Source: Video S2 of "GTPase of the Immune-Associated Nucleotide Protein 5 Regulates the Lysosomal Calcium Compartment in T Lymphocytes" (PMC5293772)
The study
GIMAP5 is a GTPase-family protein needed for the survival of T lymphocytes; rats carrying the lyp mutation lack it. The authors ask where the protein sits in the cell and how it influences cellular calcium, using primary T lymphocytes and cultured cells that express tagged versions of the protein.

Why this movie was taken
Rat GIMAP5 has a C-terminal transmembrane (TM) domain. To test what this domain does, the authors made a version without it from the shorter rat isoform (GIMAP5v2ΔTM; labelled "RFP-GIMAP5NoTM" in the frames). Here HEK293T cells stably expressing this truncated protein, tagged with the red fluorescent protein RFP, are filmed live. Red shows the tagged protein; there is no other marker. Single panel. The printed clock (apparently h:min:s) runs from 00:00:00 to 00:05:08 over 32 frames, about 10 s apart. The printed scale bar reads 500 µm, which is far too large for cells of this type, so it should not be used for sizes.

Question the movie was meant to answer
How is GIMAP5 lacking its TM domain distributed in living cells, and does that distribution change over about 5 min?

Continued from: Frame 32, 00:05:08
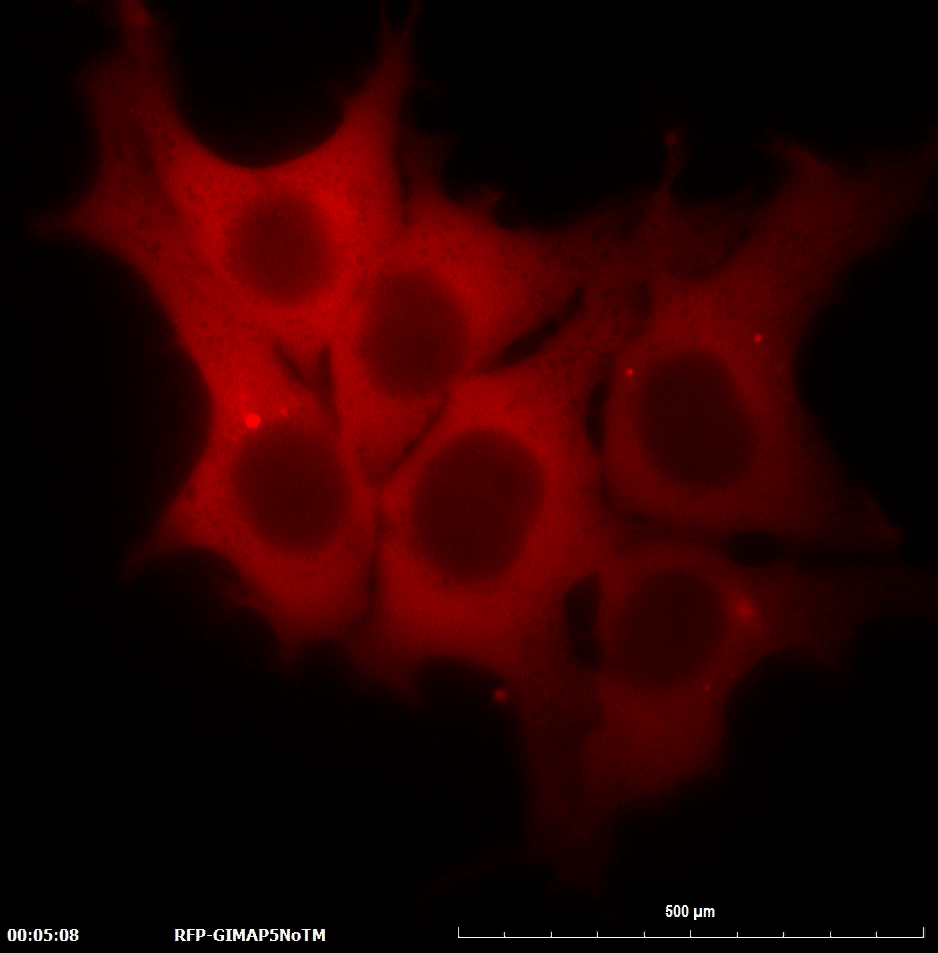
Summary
GIMAP5 is a GTPase needed for T-cell survival; in other work its C-terminal segment anchors it to lysosomes and certain vesicles, while its N-terminal part associates with microtubules (PMC8201404). Six HEK293T cells here express an RFP-tagged form without the transmembrane anchor. From 00:00:00 to 00:05:08 it fills the cytoplasm and processes and stays low in nuclei, while small, probably vesicular, structures exclude it. All cells dim together by roughly a quarter, fastest at first, most simply bleaching.

A minor fraction forms bright particles. In one strongly expressing cell, compact perinuclear spots are faintly present from the start, and the largest persists to the end without widening. Of two puncta flanking another nucleus, one stays nearly still while the other hops to and fro, with a clear out-and-back trip between 00:03:48 and 00:04:28. In the lowest cell, a particle runs along the nuclear margin between 00:01:58 and 00:02:18 and has returned by 00:03:48. The particles could be aggregates or protein on or in vesicles. Meanwhile one cell's free edge forms a curled rim by 00:01:08, which flattens into a faint lobe by 00:03:48 and briefly forms a second thin rim around 00:04:38, probably actin-driven ruffling. A nearby process shortens, ending in a bead. No membrane pool appears.

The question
GIMAP5 lacking its transmembrane domain is mainly diffuse in the cytoplasm and depleted from nuclei, with a few puncta, and its overall distribution does not change over five minutes: the nucleus-to-cytoplasm ratio stays nearly constant in all six cells. The frames at 00:00:00, 00:02:28 and 00:05:08 show this; only particles and cell edges change locally.

The movie answers the descriptive question clearly for these six cells. It only partly tests what the domain does: there is no full-length protein or RFP alone alongside and no organelle marker. The paper's Video S1 shows full-length EGFP-tagged GIMAP5v2 on many ring-like vesicles in the same cell type, which supports a role in anchorage. A steady pattern does not show whether molecules diffuse freely, and weak or brief binding to membranes or microtubules under the bright cytoplasmic signal would be missed.

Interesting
1. All six nuclei stay at about 0.52–0.61 of the neighbouring cytoplasmic signal throughout. RFP alone normally enters nuclei, so the GIMAP5 part may limit entry through size, oligomerisation, binding to cytoplasmic partners such as microtubules, or active export. The depletion is clear; its true depth, blurred by out-of-focus light, and its cause are uncertain. Confocal imaging, leptomycin B, GTP-binding mutants, RFP alone and FRAP would separate these.

2. The strongly expressing cell's largest perinuclear spot lasts from start to end. It could be an aggregate or protein in a lysosome or autophagosome. GIMAP6, a relative that naturally lacks a membrane anchor, is mainly cytosolic in HEK293 cells but moves to autophagosome-marked puncta on starvation (PMC3804274), so the second option is plausible. Persistence is certain, but the spot's core is saturated, so gain or loss of protein cannot be judged. LAMP1 and LC3 markers, FRAP and unsaturated z-stacks would help.

3. Beside the lowest cell's nucleus, a hazy bright patch persists in every frame at about 1.5 times the cell's other cytoplasm. It may be thicker cytoplasm, or clustered endosomes or Golgi retaining some truncated protein. I am confident that it persists, but not what it is. Confocal imaging with Golgi, centrosome and endosome markers, plus a soluble volume marker, would distinguish these.

